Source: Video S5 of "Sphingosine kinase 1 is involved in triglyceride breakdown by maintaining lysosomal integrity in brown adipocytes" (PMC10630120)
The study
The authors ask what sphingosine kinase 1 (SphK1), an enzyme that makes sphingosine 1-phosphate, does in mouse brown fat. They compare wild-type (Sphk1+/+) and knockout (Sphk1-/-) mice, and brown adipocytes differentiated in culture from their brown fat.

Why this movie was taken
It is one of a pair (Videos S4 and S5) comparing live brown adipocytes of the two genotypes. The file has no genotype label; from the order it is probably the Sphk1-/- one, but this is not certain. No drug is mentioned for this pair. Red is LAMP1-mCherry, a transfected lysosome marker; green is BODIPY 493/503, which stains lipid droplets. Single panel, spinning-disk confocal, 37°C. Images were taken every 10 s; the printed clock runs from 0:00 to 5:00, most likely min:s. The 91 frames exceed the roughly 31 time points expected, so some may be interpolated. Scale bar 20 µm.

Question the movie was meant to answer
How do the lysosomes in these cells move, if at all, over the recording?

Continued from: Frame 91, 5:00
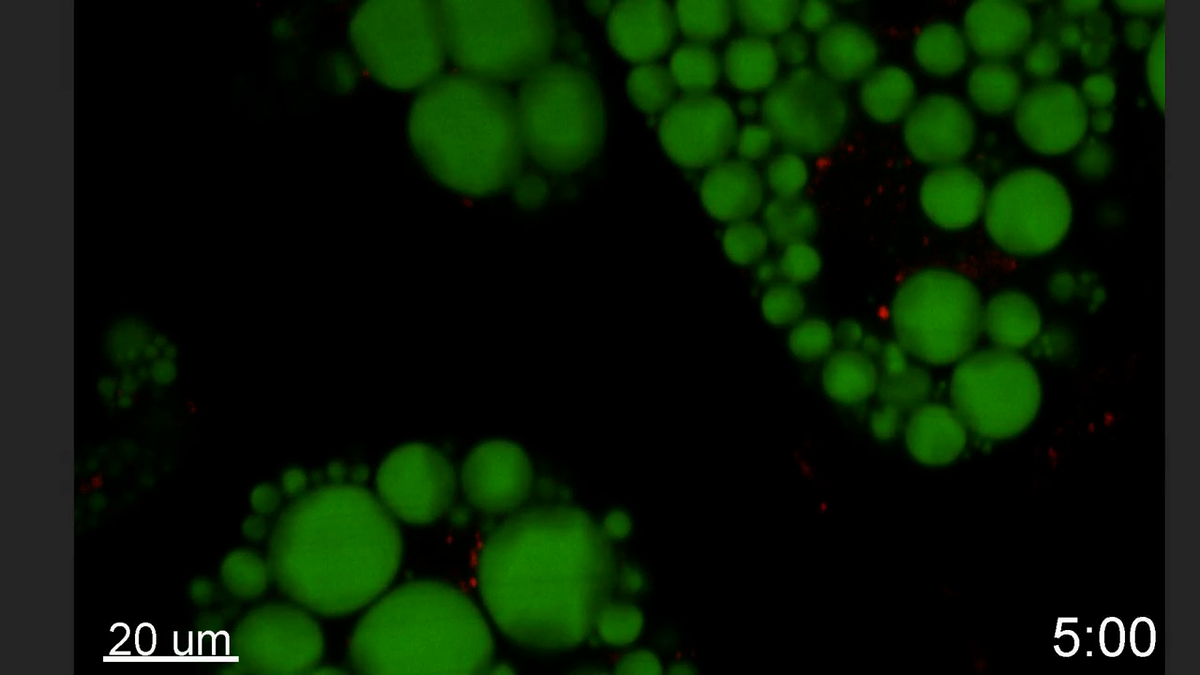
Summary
These cultured brown adipocytes pack triglyceride into many BODIPY-stained droplets, leaving lysosomes in narrow channels and a few open pockets. In other cells, motors carry lysosomes along microtubules to cargo, with tethers and pauses between runs. Here, from 0:00 to 5:00, most followable LAMP1-marked lysosomes stayed local. The one beside the upper right cell's large lower droplet remained within about 1 µm, the pocket-edge lysosome shifted about 1.3 µm overall, and the lower cell's cluster kept its place against a large droplet, with a sudden 1.5-2 µm rearrangement between 1:00 and 1:08 and a bright spot separating into two just before 2:00. One lysosome did travel: at the upper right cell's outer margin it slid about 7 µm from 2:33 to 3:47, at 0.09 µm/s, and stopped against another. The far-left droplets crept outward 6-7 µm by 4:00, then turned along the edge and slightly back by 5:00. The lower cell's left-side droplets shifted about 1.5 µm toward its centre. Droplets kept their sizes while BODIPY dimmed throughout, probably from bleaching, so this is no evidence for lipolysis.

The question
Most lysosomes that could be followed jiggled, took small steps or drifted slowly; their typical greatest displacement was about 1 µm. Comparing 0:00, 1:20, 2:40, 4:00 and 5:00 shows this best at the upper right cell's pocket edge and lower droplet, and in the pair outside its droplets. The exceptions are the slow 7 µm slide along the margin, the quick rearrangement in the lower cell near 1:05, and an erratic patch between the cells from 2:33 to 3:05, probably drifting in the medium. No multi-step run at the usual motor speed (about 0.6 µm/s, PMC3908945) was found, although images about 3 s apart in one focal plane could miss very short ones. In the paired movie lysosomes are brighter and more numerous, and they too mostly stay within about 1 µm, but at least one runs about 7 µm in 17 s near its end. One such event among several times more lysosomes does not establish a difference, and an effect of SphK1 needs confirmed genotype and more cells.

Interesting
First, lysosomes stay put even away from large droplets: dim pocket spots keep their pattern from 0:00 to 5:00, and the pair outside the droplets hardly moves. Crowding by droplets is therefore an incomplete explanation; tethering or weak motor engagement is possible. Confidence in confinement is high, in cause low. Fast tracking with labelled microtubules, plus nocodazole, would test it.

Second, the margin lysosome moves steadily yet several-fold slower than usual motor transport, and ends at another lysosome, which had itself crept the same way. A slow motor, flow of the cortex or a retracting edge could drive it. Confidence in the path is high, in mechanism low. Labelled microtubules and actin, with motor or myosin inhibition, would separate these.

Third, the lower cell's LAMP1 cluster lies along one large droplet for five minutes while its members slide and overlap. This could be a contact serving lipid transfer or lipophagy, or trapping in the channel. Persistence is clear, function uncertain. Electron microscopy, contact reporters and lysosomal acid lipase inhibition could separate these.

